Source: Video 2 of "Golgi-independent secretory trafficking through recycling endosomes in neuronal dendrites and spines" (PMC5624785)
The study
The authors hold newly made synaptic membrane proteins in the endoplasmic reticulum (ER) of cultured rat cortical neurons, release them with a drug, and follow where they go in the cell body (soma) and dendrites.

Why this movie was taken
It shows one live neuron expressing 3xFM-mEOS3.2-GluA1, an AMPA-type glutamate receptor subunit whose FM domains cluster and keep it in the ER until the drug DDS is added. mEOS3.2 changes from green to red under 405 nm light; here the light was aimed at the soma. Left panel: total GluA1 (green channel); middle: photoconverted GluA1 (red channel); right: merge. By the caption of the companion Video 1, said to be the same except for the photoconverted region, conversion fell between time points 1 and 2, DDS was added just after time point 2, and z-stacks were taken every 10 min. The printed clock runs from -10 to 120 min. Probably shown as maximum projections. Scale bar 20 µm.

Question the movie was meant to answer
How is GluA1 that was in the soma at photoconversion distributed over time after release from the ER, compared with total GluA1?

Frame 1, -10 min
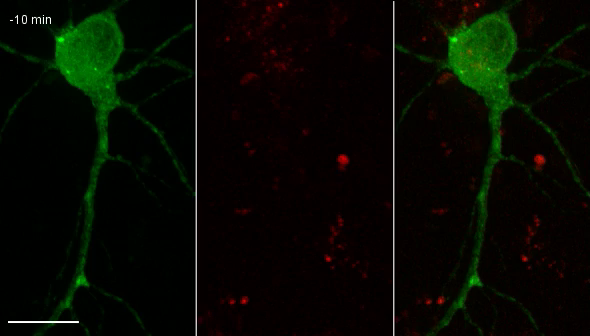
The neuron is holding its newly made GluA1 in the ER, which in neurons runs from the nuclear envelope through the soma and far into the dendrites. The FM domains cluster the receptor so that it cannot leave; DDS should dissolve the clusters and allow GluA1 into COPII carriers at ER exit sites. Cargo then normally passes through the ER–Golgi intermediate compartment and Golgi, concentrated in the soma, although many dendrites also contain exit sites and Golgi-like outposts. Converting only the somatic pool will ask whether receptor from the soma stays to be processed there or spreads into dendrites, through the ER membrane or in carriers.

Before conversion and drug, total GluA1 is spread through the soma, around a faintly outlined nucleus, and continues down the thick main dendrite into thin branches, as expected for ER retention. Receptor is therefore already in dendrites before release. It looks denser at a distal branch point, probably because more ER-containing volume lies there, and a few bright somatic spots may be local clusters. The photoconverted channel shows no neuron-shaped signal, only scattered spots, mostly off the cell. These are probably autofluorescence, including possible lysosomal material in the soma, and should not be counted later as GluA1 carriers.

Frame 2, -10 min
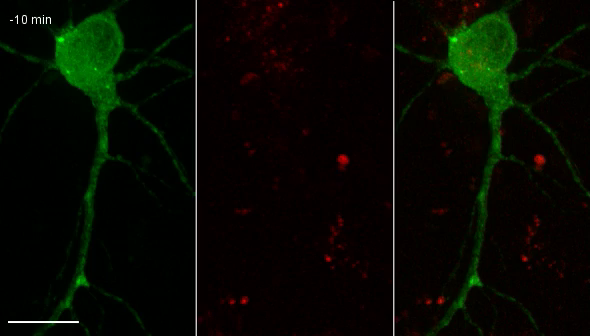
The neuron is still in its starting state: the FM-clustered GluA1 remains in the ER of the soma and dendrites, and no somatic pool has yet been converted. The clock still reads -10 min and total GluA1 has the same distribution, including the bright somatic spots and the denser distal branch point, so this is almost certainly the same z-stack shown again. It therefore cannot serve as independent evidence that ER retention is stable over time.

The photoconverted channel still lacks any neuron-shaped signal, and the scattered spots keep their places, most of them off the cell. This is the baseline against which to judge the next time point: converted GluA1 should appear as a new signal filling the soma, and the dendrites should show little of it if the light was well confined and little receptor has moved out by then.

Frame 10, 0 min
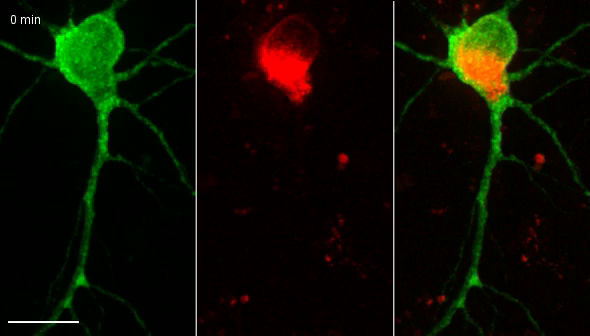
The neuron now carries a marked somatic cohort of GluA1, which should still be FM-clustered in the ER because DDS goes in just after this time point. Converted receptor packs the cytoplasm between the nucleus and the base of the main dendrite and ends abruptly there, with no clear signal in dendrites. Contrary to my earlier expectation, it does not fill the soma evenly. A fainter rim traces the nucleus, consistent with GluA1 in the nuclear envelope, which is continuous with the ER; weak stray conversion or limited spread through ER membrane could each explain it.

Conversion is evidently partial: the green form persists in the targeted cytoplasm and continues through the dendrites. It has brightened by nearly half in the main dendrite and more in the untargeted soma, but least near the dendrite base, where conversion was strong. So quick and widespread a rise is probably mEOS3.2 photophysics or an imaging change rather than synthesis or trafficking. The brightest spot, outside the target, is still there, while spots inside it have dimmed, as expected if their green form was converted. Since the dendrites start essentially unmarked, converted GluA1 appearing there later would come mainly from the soma.

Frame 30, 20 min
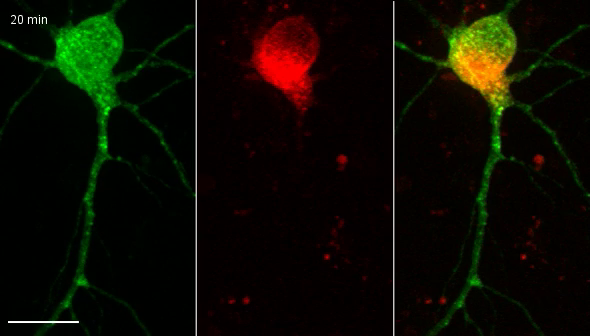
DDS has released GluA1 in two visible steps: the receptor first spreads, then gathers into puncta. By 10 min the sharp edge of the converted pool had softened into a smooth gradient reaching around the nucleus and, faintly, into the base of the main dendrite, while total GluA1 still looked smooth. Dissolved FM clusters probably let the receptor diffuse through the continuous ER membrane. By 20 min GluA1 has become granular in the soma and punctate in dendrites, probably as it concentrates at ER exit sites and the ER–Golgi intermediate compartment; without a compartment marker, Golgi outposts or carriers remain possible.

A faint converted trail now runs about 10 µm down the main dendrite, to just short of its first branch, and enters the bases of side dendrites. Most somatic receptor is still only finely granular, so ER diffusion is the likeliest source of this early spread, although early carriers are possible. Puncta in the proximal main dendrite are bright in total GluA1 but carry little converted receptor. Cargo shipped from the converted region should carry both forms, so these puncta probably gathered mainly from nearby ER.

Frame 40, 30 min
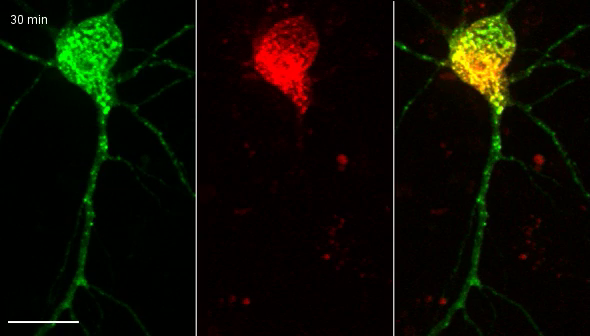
The neuron is now emptying its ER: GluA1 has moved from a smooth, finely granular distribution into large bright puncta and short, linked elements throughout the soma, with darker gaps between them. The haze at the shoulder of the main dendrite's base has thinned as the puncta there brightened, which fits receptor concentrating rather than simply more being made. Merging ER–Golgi intermediates and Golgi probably form these structures, since the neuronal Golgi often surrounds the nucleus and reaches into the main dendrite; no marker confirms this.

Converted GluA1 gathers in similar clumps, and the two forms now overlap across more of the soma, so both are probably entering shared compartments.

Dendritic GluA1 has also sharpened into puncta, even in thin side branches. The puncta just before the first branch of the main dendrite now hold some converted receptor, so a little somatic GluA1 has arrived, but relative to total GluA1 they carry only about a tenth of what the soma does. Local gathering of dendritic ER cargo therefore remains the better explanation for most of it. Several proximal clusters stay in place over 10 min, favouring stationary sites over moving carriers, although sampling is sparse.

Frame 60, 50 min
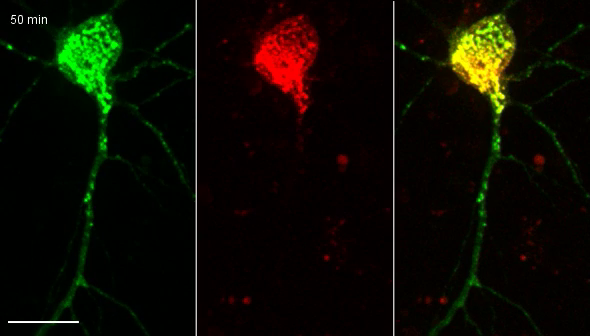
The neuron keeps moving GluA1 out of the diffuse ER pool and into compact compartments. By 40 min the somatic clumps have thickened into linked, ribbon-like elements reaching the base of the main dendrite, and by 50 min they are brighter, with dark gaps between them. This is probably cargo building up in the Golgi and its neighbouring intermediates. The two forms now match more closely across the soma, suggesting that they mix in the ER and shared Golgi, although newly made unconverted GluA1 or bleaching of the converted form could also shift the ratio.

In the dendrites, the haze between puncta thins and total GluA1 in the main dendrite is now about a third below its level at 0 min, while the clusters before the first branch and farther along stay near their 30 min positions. That strengthens the case for stationary sites collecting local cargo. Converted receptor in the cluster before the first branch has risen by about 40% since 30 min, so somatic GluA1 is still arriving slowly; little or none is clear beyond the branch. The distal branch point remains fairly smooth but has dimmed at least as much as the shaft beside it, so its ER does not seem to empty more slowly.

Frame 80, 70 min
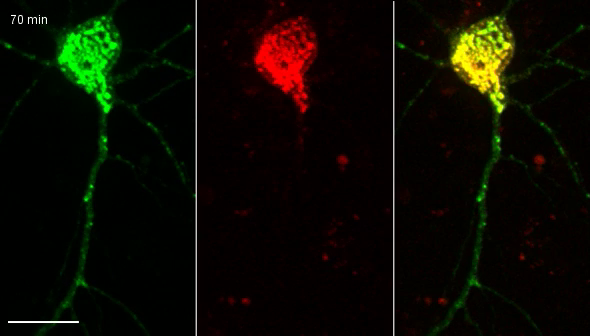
The neuron is consolidating GluA1 in somatic compartments while a trace of the marked cohort moves farther along the main dendrite. Between 50 and 70 min the somatic elements become slightly coarser, with wider dark gaps, and resolve into chunky pieces at the base of the main dendrite. Converted receptor takes on the same pattern. Cargo is probably still leaving the ER for the Golgi, whose linked stacks could give this shape, although bulky post-Golgi compartments are possible without a marker.

In the main dendrite, the clusters before the first branch and farther along persist near their earlier positions, while some weaker puncta dim, as they do in a thin side dendrite. Total GluA1 in the main dendrite is now about 40% below its level at 0 min, whereas the soma has lost little. Local sites may be passing cargo on to small carriers or the plasma membrane, or some cargo may return to the soma; bleaching should contribute but would not by itself spare the soma. From 60 min a very faint converted trail extends past the first branch, while converted receptor in the cluster before it holds steady. Somatic supply therefore continues but stays small. Departing carriers could be missed at 10 min sampling.

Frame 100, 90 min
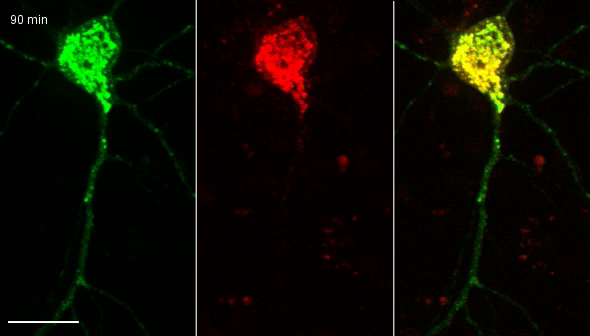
The neuron now carries a little of the marked somatic GluA1 as far as clusters beyond the first branch, while most stays in somatic compartments. Converted receptor in the cluster before the branch is at its highest so far at 80 min, and by 90 min a faint beaded trail extends to the next lasting cluster, about 13 µm past the branch. The beads suggest carriers or local compartments that have taken up somatic cargo, but receptor diffusing in the ER or plasma membrane could also supply them, and the signal is close to background.

In the soma, the side away from the main dendrite has thinned into separate clumps, and a fine rim of both GluA1 forms stands out at the cell edge. The rim dims rather than brightens as its surroundings clear, so it is probably peripheral ER or membrane being uncovered rather than receptor building up at the surface. GluA1 released in this way reaches the surface of hippocampal neurons within 45–60 min (PMC10118384), so some surface receptor is still likely; only a surface label would decide.

Two of the total GluA1 clusters beyond the branch have faded by 80 min, leaving one there and one before the branch as the most persistent. These still carry little converted receptor, so somatic supply remains a minor addition to their locally gathered cargo.

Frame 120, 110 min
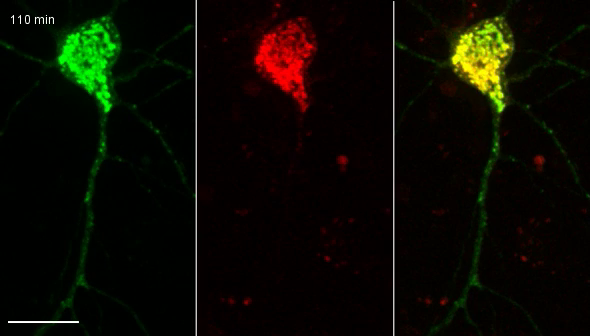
The neuron still holds most of its marked GluA1 in the soma, and the small amount in the main dendrite is now declining rather than building up. The faint trail of converted receptor past the first branch is present again at 100 min, so it was probably real signal, but by 110 min it is weaker and has not advanced. In the cluster before the branch, converted receptor has fallen by about 30% since 90 min, while the somatic pool has lost only a few percent. Either somatic carriers leave too sparsely to replace what goes, or their cargo disperses along the shaft and plasma membrane below detection.

The two lasting clusters of total GluA1, before and beyond the first branch, last through 100 min and dim clearly by 110 min, along with puncta in side dendrites. The shafts remain labelled, but total GluA1 in the main dendrite is now less than half its level at 0 min. Because both forms fall together in the cluster before the branch, local sites may now be discharging cargo faster than the depleted ER refills them, although bleaching or a focus change could also dim small puncta together.

In the soma, both forms stay in matching linked clumps and the peripheral rim persists, though dimmer, so much GluA1 is probably still in Golgi or post-Golgi compartments almost two hours after release.

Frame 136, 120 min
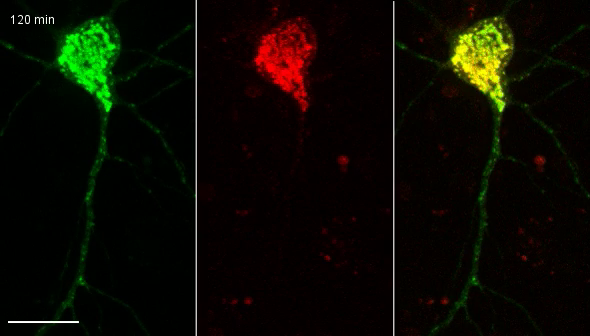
The neuron ends the movie with most of its marked GluA1 still in the soma, two hours after release began. Both receptor forms remain in matching linked clumps that reach the base of the main dendrite, with little change over this interval. The converted pool is about a fifth dimmer than at its peak, but off-cell autofluorescent spots have dimmed similarly over the same period, so this need not mean export. Cargo is probably still passing through Golgi or post-Golgi compartments, with export either slow or balanced by cargo still arriving.

Converted receptor persists as a faint trail in the main dendrite to just past the first branch, with weaker traces beyond and at the bases of side dendrites, where a little has been detectable since 20 min. The cluster before the branch has not recovered from its dimming at 110 min; it has lost more of both forms, which makes a passing focus change a poor explanation. Carriers, ER diffusion or receptor moving in the plasma membrane could each supply the trail, which is barely above background.

Total GluA1 still labels the dendrites far beyond that trail, at less than half its 0 min level, with small puncta along the shafts and a bright one at the distal branch point, like one seen there at 80 min. Over two hours, dendritic GluA1 thus appears to come mainly from receptor already there at conversion, with limited somatic supply, although bleaching, partial conversion and dilution could hide some of it.

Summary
The neuron holds FM-clustered GluA1 in an ER that runs from the nuclear envelope into the dendrites; DDS dissolves the clusters so that the receptor can leave. At -10 min, GluA1 is smooth throughout the soma and dendrites. At 0 min, the converted receptor occupies the somatic cytoplasm between the nucleus and the main dendrite, with a sharp edge. After DDS, that edge softens by 10 min, and by 20 min a faint converted trail reaches about 10 µm into the main dendrite and the bases of side dendrites, probably by diffusion in ER membrane. By 20–30 min, GluA1 gathers into puncta in both soma and dendrites, probably at ER exit sites, ER–Golgi intermediates and Golgi.

By 50 min, both receptor forms share linked somatic clumps, probably Golgi and neighbouring compartments, which persist to 120 min. Dendritic clusters form in place and carry little converted receptor, so they probably collected cargo mainly locally. Some fade by 70–80 min; two last to about 100 min. Converted receptor in the cluster before the first branch rises to a peak at 80 min and then falls by about half, and a very faint trail passes the branch from 60 min. Meanwhile total GluA1 in the main dendrite falls by more than half from 0 to 120 min, while the soma loses little.

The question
Somatic GluA1 spreads through the soma and concentrates there; only a little enters the dendrites over two hours, whereas total GluA1 extends throughout them. The movie answers this partly. The 0 min frame shows confined conversion, 20–30 min shows the small early spread to near the first branch, 50 min shows mixed somatic clumps alongside dendritic clusters with roughly a tenth as much converted receptor relative to total, and 80–100 min shows the faint trail at its fullest, to about 13 µm past the branch.

The far-dendrite result is a lack of detection, which bleaching, dilution or partial conversion could produce. The brightest somatic signal is saturated in both channels, so gains and losses there are blunted. The green channel also strictly reports unconverted receptor, including any in the soma. This is one neuron, sampled every 10 min, without compartment or surface markers.

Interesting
1. Two dendritic clusters, about 8 and 25 µm from the soma, keep their positions for over an hour. They could be stable exit sites, Golgi outposts or endosomes that repeatedly handle local cargo. In cultured hippocampal neurons, stacked outposts are largely restricted to one primary dendrite, often its proximal part (PMC7726432), which fits the location but does not identify them. I am fairly sure they persist, but unsure of their identity. Faster imaging with Sec23, GM130 and recycling-endosome markers, plus bleaching single clusters to watch refilling, would test this.

2. The soma-to-dendrite ratio of total GluA1 about doubles over two hours, because the dendrites dim while the soma holds its level. Some dendritic receptor may travel back to somatic Golgi, although new synthesis, concentration or surface delivery could explain it. In companion Video 1, receptor converted in a dendrite spreads back along it to the edge of the soma but hardly builds up in the soma itself, which argues against large-scale return. My confidence in a return route is low. Repeating that experiment with synthesis blocked and with summed, unsaturated intensities would test it.

3. Much GluA1 remains in somatic clumps at 120 min, while a thin peripheral rim persists but dims. Late secretory export may be limiting, perhaps because of overexpression, or arrival and departure may balance. Retention is clear; its cause is not. Surface labelling, Golgi and lysosome markers, and lower expression would separate these possibilities.

